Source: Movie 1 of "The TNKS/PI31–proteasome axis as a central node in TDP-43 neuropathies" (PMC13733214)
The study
The authors culture neurons from mouse embryos and film proteasomes inside living axons. They compare neurons from wild-type mice with neurons from mice carrying the ALS-linked human TDP-43 A315T mutant, each with or without XAV939, a drug that inhibits the enzyme tankyrase (TNKS).

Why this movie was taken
It is one of four movies (1 to 4) of the baseline condition: primary spinal cord cultures from E12.5 non-transgenic wild-type embryos, treated with DMSO, the vehicle control for the drug. About 60% of cells in such cultures stain for the motor neuron marker ChAT. Cells were incubated with 1 µM MV151 for 1 h and imaged at day 6 in culture on a spinning-disc confocal. Red is MV151, a fluorescent probe that binds the active catalytic subunits of the 20S proteasome. Single panel; printed clock 0:00 to 3:00, read as min:s (the paper gives 0.5 s per frame, which fits the 361 frames). Scale bar 15 µm. No label marks which process is the axon.

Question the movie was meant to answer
Do MV151-labelled spots change position along the neuronal processes under control conditions, and if so, in which direction and how far?

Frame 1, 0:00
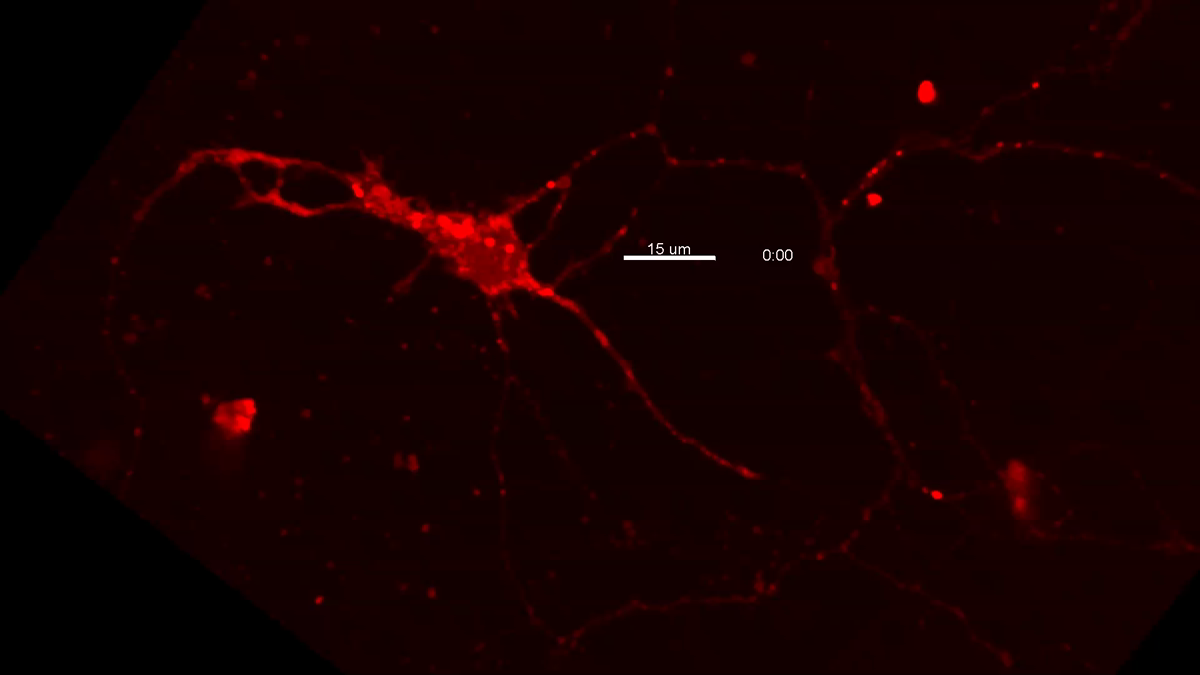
This cultured wild-type neuron carries its protein-degrading machinery far from the cell body. MV151 binds the active catalytic subunits of the 20S proteasome, covalently as known from other work, so its signal reports proteasomes that were active when labelled; it also blocks those sites and does not show ongoing degradation. Most signal lies in the soma and the thick proximal processes, where much of the cell's protein is made. Thin neurites hold a faint continuous signal dotted with discrete puncta, several of them closely spaced along one distal branch. The faint signal is probably dispersed proteasomes; each punctum is probably a cluster or a proteasome-laden membrane carrier, although probe trapped in lysosomes could look similar.

In other work, kinesin and dynein carry proteasomes along microtubules, and the adaptor PI31, which tankyrase can regulate, helps couple them to motors. This vehicle-treated cell sets the baseline for testing whether mutant TDP-43 or tankyrase inhibition alters that traffic.

A single frame shows distribution, not movement. Because no process is identified as the axon and some distal neurites may belong to other cells, direction can be called outward or inward only where a process traces to this soma. The bright bodies off the neurites are probably debris or probe aggregates.

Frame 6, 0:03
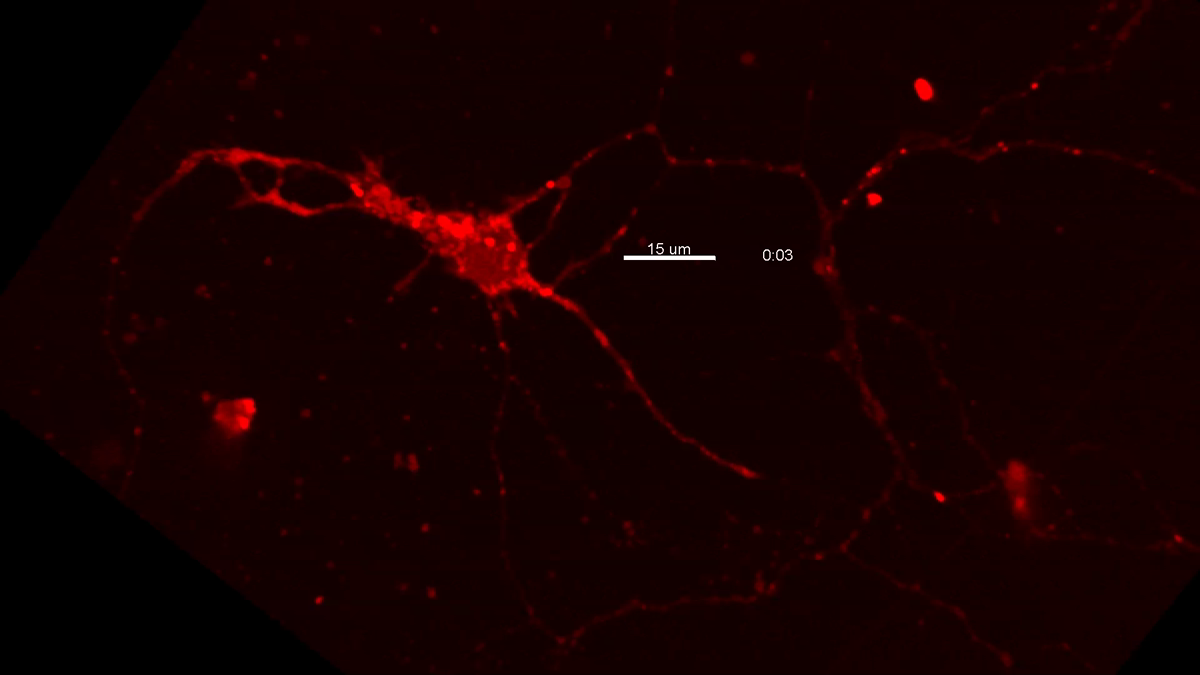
Some proteasome-laden puncta in the distal branch are already travelling, while most of the labelled pool stays put. Beyond the branch point, at least two puncta run along the same process toward the fork. One covers roughly 3 to 4 µm and a second closes about 2 µm on a neighbour that barely moves. That averages about 1 µm/s, along one line, which is too fast and directed for diffusion of something this size and fits motor-driven transport.

On the separate process that bridges from the junction to this soma, several puncta shift about 0.5 to 2 µm toward the cell body. Here "inward" is better supported, and dynein is the likely mover if this process is an axon.

The movers on both processes slow together after a quick start. Neighbours on both hold still, which argues against a shared tug; uneven timing of the first frames could exaggerate the early speeds. On the other side of the fork, one punctum shifts only about 0.5 µm the opposite way, too little to call transport. The large off-neurite body tilts without following any process, supporting debris.

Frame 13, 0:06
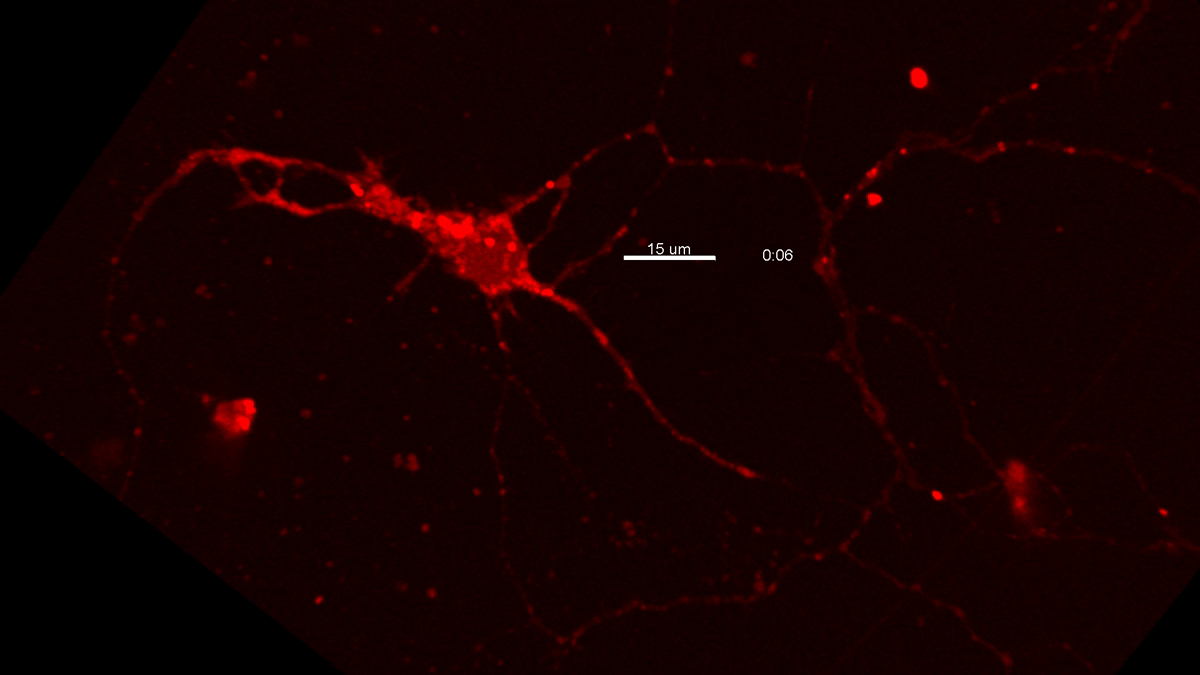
The distal branch has gone from running to near-pausing, while proteasome-laden puncta on two other thin processes make the longest displacements of this interval. Beyond the fork, the trailing mover creeps only about 1 µm further toward it, roughly 0.3 µm/s against about 1 µm/s before, and the close pair nearer the fork barely shifts. Stop-and-go movement is common for motor cargo in other work; brief detachment, opposing motors or docking could each explain it here.

On the faint process near the distal field edge, one punctum covers about 4 µm at a steady 1.3 µm/s. This process cannot be traced to the soma, so its polarity is unknown. On the long thin process that leaves this soma directly, a faint punctum runs about 5 µm away from the cell body at about 1.6 µm/s. Outward can be assigned here, and a kinesin is the probable mover if its microtubules point plus-end out, as in axons in other work.

On the near side of the fork, one punctum creeps another 0.7 µm, away from the thicker trunk. Soma and proximal signal hold steady. The large off-neurite body keeps tumbling, again following no process.

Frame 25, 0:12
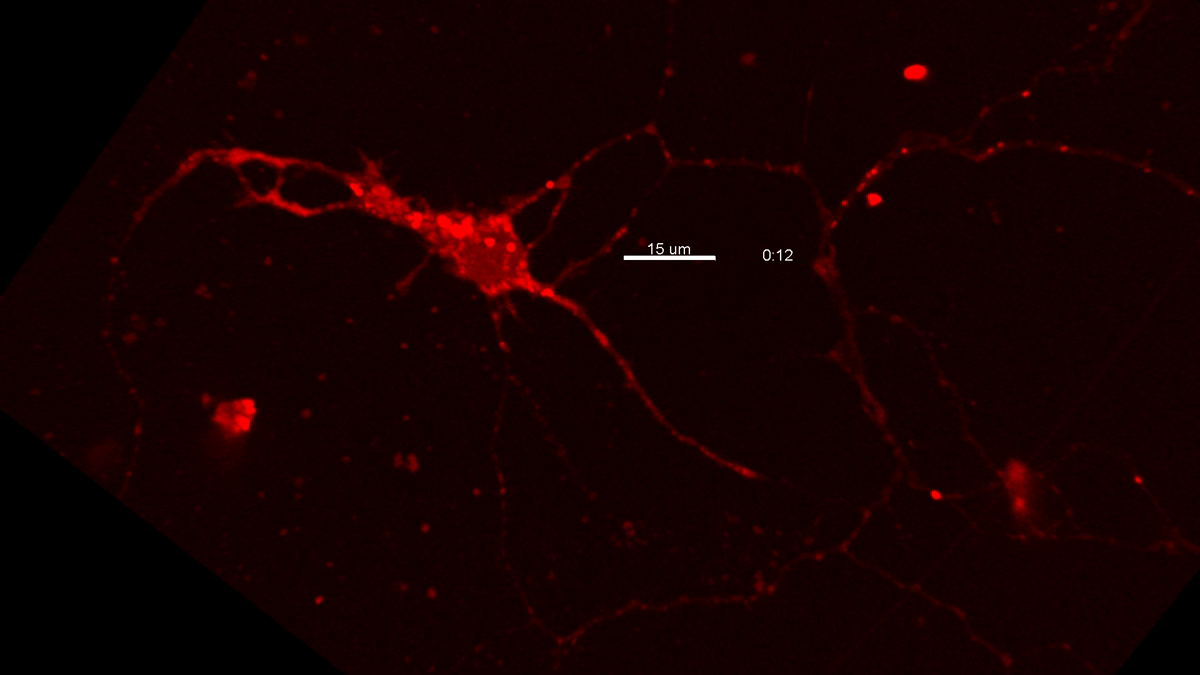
Proteasome-laden puncta now travel both ways along a single neurite bundle. One leaves the swelling on the thick trunk and runs about 6 µm past the junction into the distal branch, speeding up from roughly 0.5 to 1.5 µm/s. Just ahead of it, another creeps about 1 µm the opposite way, then stalls, while a neighbour farther along holds still. Opposing motion this close together rules out a shared tug as the explanation for the long run and favours motors acting on individual cargoes: either kinesin and dynein on one process, or one motor in fasciculated axons of opposite orientation.

The compact cluster nearby loosens into a row of separate puncta, so it was several proteasome-bearing units rather than one body. On the side branch, one punctum moves nearly 2 µm toward the fork. The mover near the field edge keeps going, covering about 7 µm at just over 1 µm/s.

These processes do not trace securely to this soma. The long thin process that leaves the soma does, and its faint punctum runs another 8 to 9 µm outward at about 1.5 µm/s, past stationary puncta.

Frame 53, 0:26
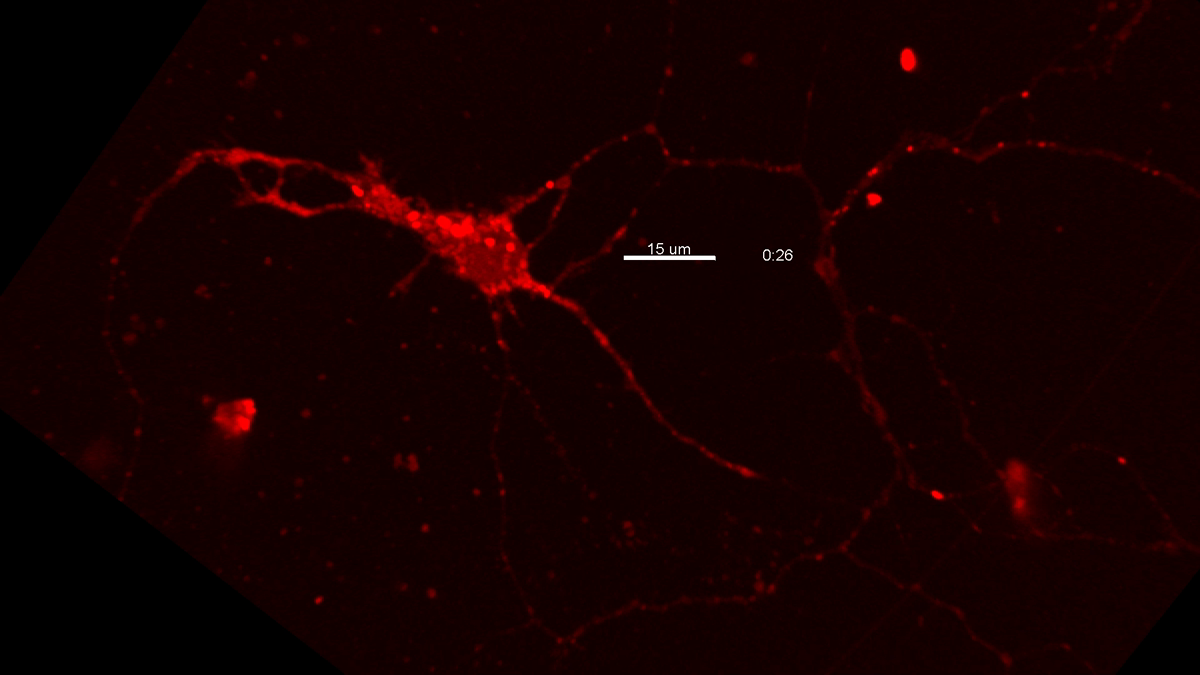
Neighbouring proteasome-laden puncta on the same stretch of neurite now behave independently. Beyond the fork, the close pair splits: one member travels about 6 µm toward the fork, starting near 0.8 µm/s and then slowing to a creep, while its partner holds its place. A third punctum behind them advances about 3.5 µm the same way, faster in the second half. The fixed partner argues against sliding of the whole neurite and fits individual cargoes engaging motors, pausing or staying tethered.

On the trunk side of the fork, one punctum edges about 1 µm the opposite way, then stops. A punctum that had left the cluster creeps about 5 µm to the junction, where three now crowd. One of them overshoots some 2.5 µm onto the trunk and turns back. Opposing motors on one cargo could cause such a reversal, though crowding makes identities uncertain.

The mover near the field edge nearly pauses for about 10 s, then covers roughly 4 µm at close to 1 µm/s. On the thin process leaving the soma, the faint punctum covers another 10 µm outward, then halts. On the bridging process, two puncta creep about 1.5 to 3.5 µm toward the soma. Soma and proximal signal stay put.

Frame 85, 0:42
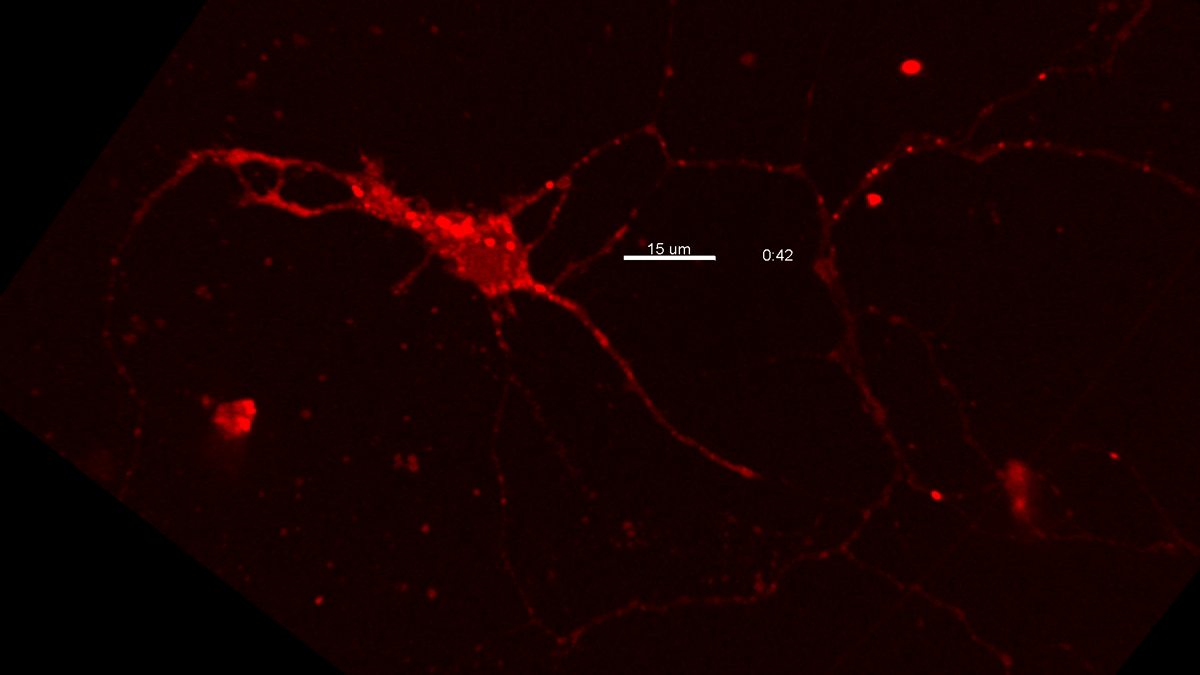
Proteasome-laden puncta now show both sustained transport and a clear change of direction. At the distal end of the branch, a newcomer reaches a parked punctum, and one of the two runs about 11 µm toward the fork, averaging about 0.7 µm/s and quickening late. The side-branch punctum that earlier moved toward the fork holds for about 11 s, then travels about 4 µm the other way. It can be followed throughout, so its carrier probably engages opposing motors in turn, although a switch between antiparallel microtubules would look alike.

A punctum at the fork creeps about 3 µm toward the trunk. Another leaves the junction, reaching about 1.5 µm/s, slows in the trunk-side cluster and apparently emerges beyond it, about 11 µm in all. At the junction, one peels off about 3 µm into the process leading back to this soma. Inward is therefore likely, though fasciculation leaves its origin unproven.

On the long thin process that leaves the soma, the halted faint punctum restarts and covers about 15 µm outward at some 1.2 µm/s. The two somatic processes thus carry cargo in opposite senses. The field-edge mover again nearly pauses.

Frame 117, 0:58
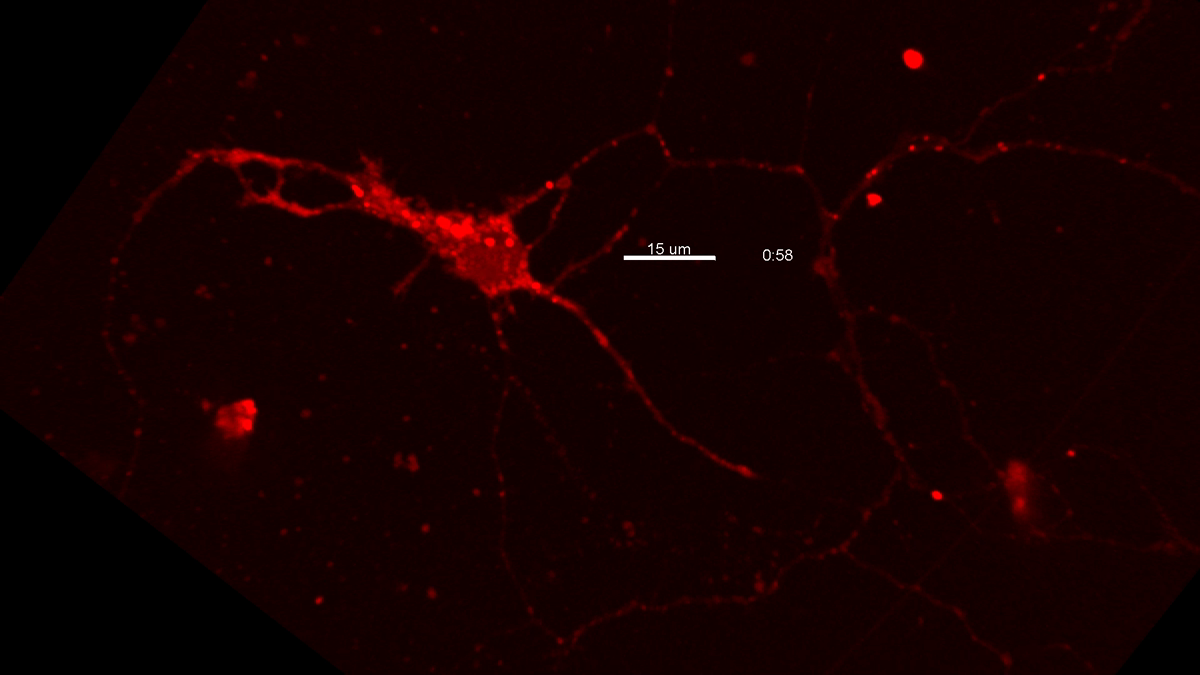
Oppositely moving proteasome-laden puncta now pass one another inside the same bundle. One leaves the cluster beyond the junction and runs about 9 µm toward the fork, slowly at first, then at about 1.2 µm/s past a stationary punctum before slowing. Near the fork it crosses another creeping about 2 µm trunkward. They pass side by side, so separate microtubule tracks or fasciculated axons are likely, and parked cargo does not block the route.

Beyond the fork, three or more puncta advance about 3 to 4 µm toward it, starting at different times; one slows almost alongside the stationary partner. Staggered starts again argue against neurite sliding.

The punctum that peeled off at the junction continues another 6 µm at roughly 0.4 µm/s along the process seemingly leading to this soma. That strengthens an inward, probably dynein-driven reading, though fasciculation still leaves its origin uncertain. The field-edge mover waits about 8 s, then covers nearly 7 µm, extending its stop-and-go behaviour.

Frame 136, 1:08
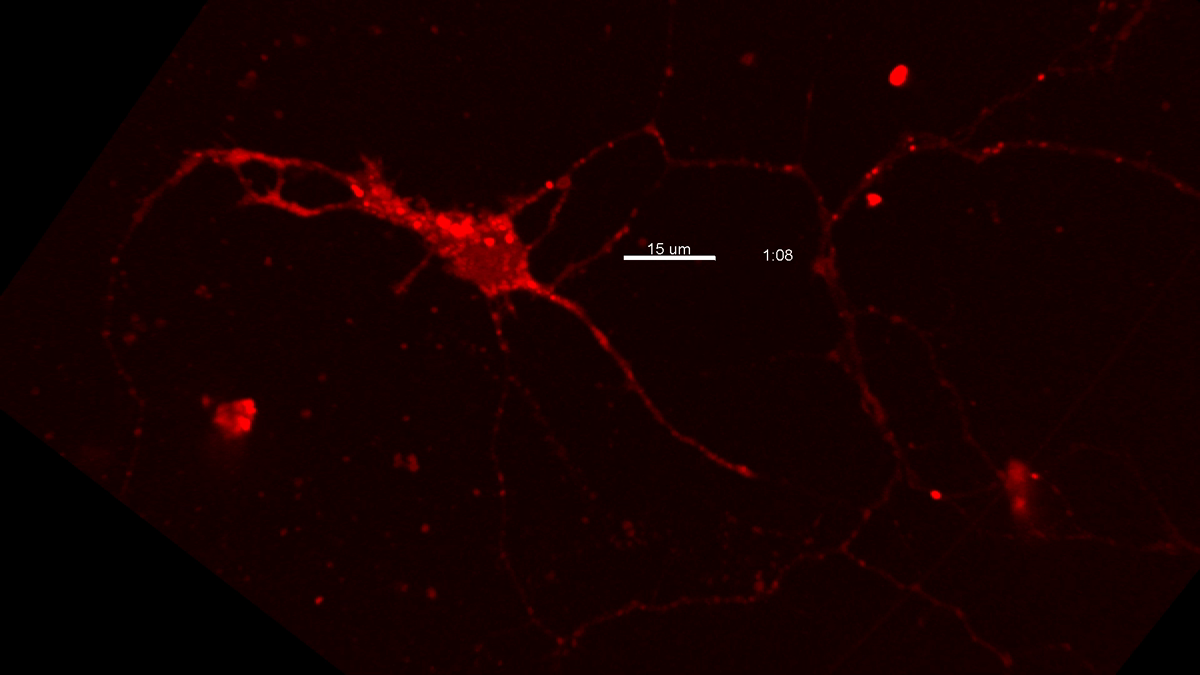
A single proteasome-laden cargo keeps its direction through the fork, which shows that long-range delivery can survive pauses and branch points. The punctum that left the junction cluster enters the distal branch and covers about 8 µm. It starts near 0.3 µm/s, climbs past 1 µm/s, hesitates for a second or two, then resumes to end among the parked pair, where crowding blurs identities. Together with its previous run that makes about 17 µm one way, far beyond diffusion and probably one motor type dominating.

The punctum it crossed creeps some 2.5 µm trunkward and stalls beside the fixed one, so this stretch may favour pausing or docking.

Toward this soma, the peeled-off punctum slows to about 0.2 µm/s, and a fainter one seems to follow it from the junction, weakly supporting an inward route. The field-edge mover covers another 7 µm, mostly early, then nearly stops. Soma and proximal signal remain steady.

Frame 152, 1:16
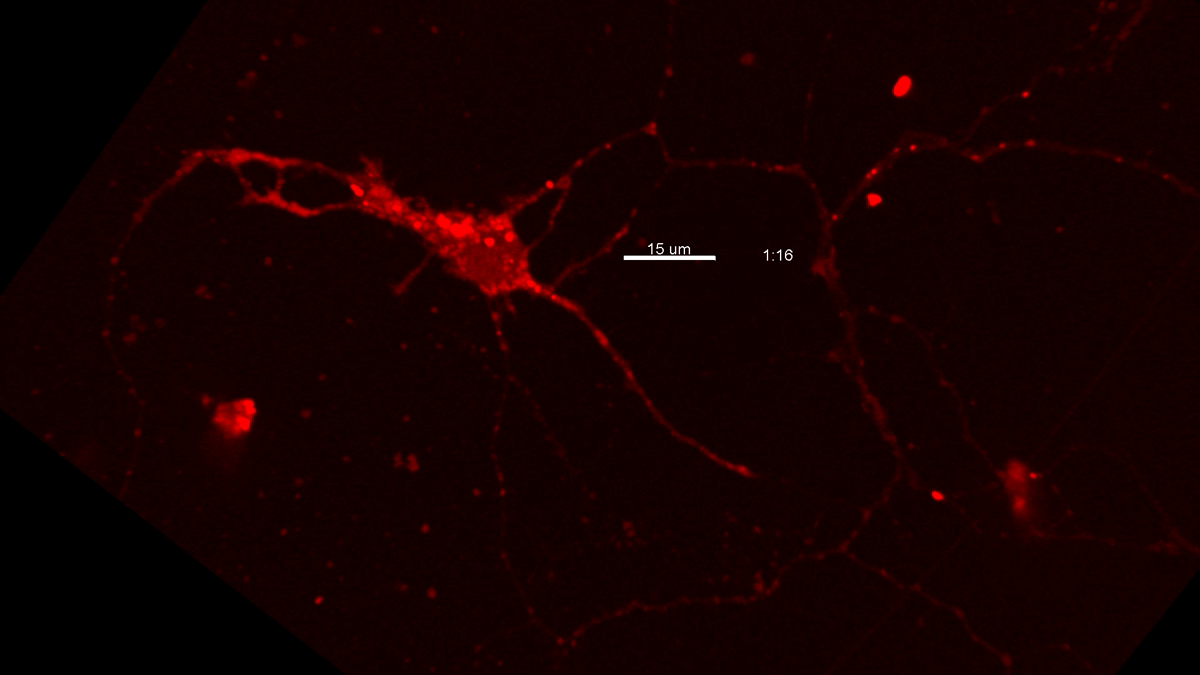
Proteasome-laden puncta gathered just beyond the fork now leave one another in opposite directions, so this stretch works as a pausing site rather than a final destination. One edges about 2 µm back to the bend beside the fork and parks there for the last few seconds. Another leaves distally after a slow start, covers roughly 4 to 5 µm at up to about 1.5 µm/s, and overlaps a punctum that has crept nearly 2 µm toward the fork. The distal mover may be the cargo that crossed the fork earlier, but crowding prevents certain identification.

On the trunk side, the stalled punctum waits about 2 s, then leaves its fixed neighbour and creeps 3 µm trunkward at about 0.5 µm/s. That stall was therefore a reversible pause, perhaps a motor detaching and re-engaging.

The side-branch punctum returns about 4 µm toward the fork, mostly within 5 s, to the spot it had left. One followed cargo has thus travelled both ways, which fits opposing motors taking turns. The field-edge mover hardly moves, held beside the diffuse body. On the process leading to this soma, the peeled-off punctum makes little progress, but its faint follower gains almost 3 µm inward.

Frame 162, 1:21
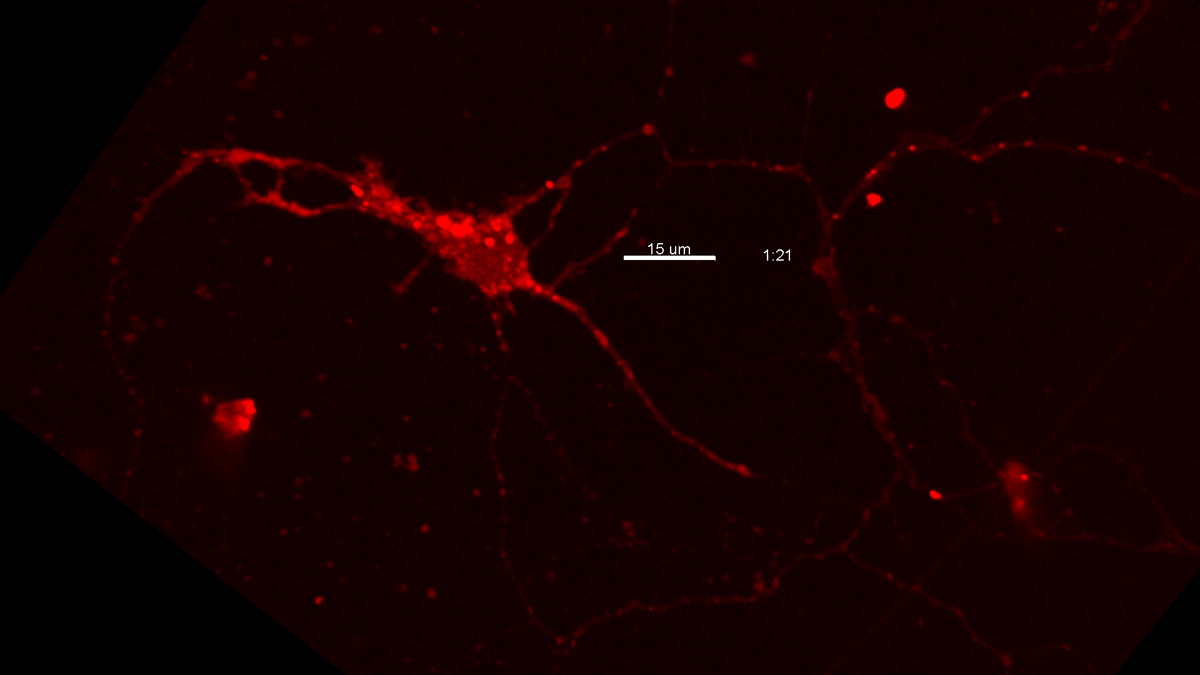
The two proteasome-laden puncta that overlapped beyond the fork separate again, so they passed rather than fused. After about a second, one punctum emerges on the distal side and travels roughly 8 to 9 µm onward, away from the fork, while a dimmer one stays at the meeting point. The run is fastest at the start, close to 2 µm/s, then slows to nearer 1 µm/s. That start is quicker than most earlier runs and fits strong motor engagement with little load. The traveller is probably the cargo that arrived from the fork and continued distally, but the two could have exchanged identities while overlapped.

On the trunk side, the creeping punctum covers less than 1 µm more, then stalls again. Its former neighbour and the close pair hold still, as does the side-branch punctum, so a shared pull on the neurite cannot explain the long run.

On the process leading to this soma, two puncta have met at its sharp corner, and one now moves off toward the cell body while the other stays. Most labelled proteasomes remain parked, including the steady pool in the soma and proximal processes.

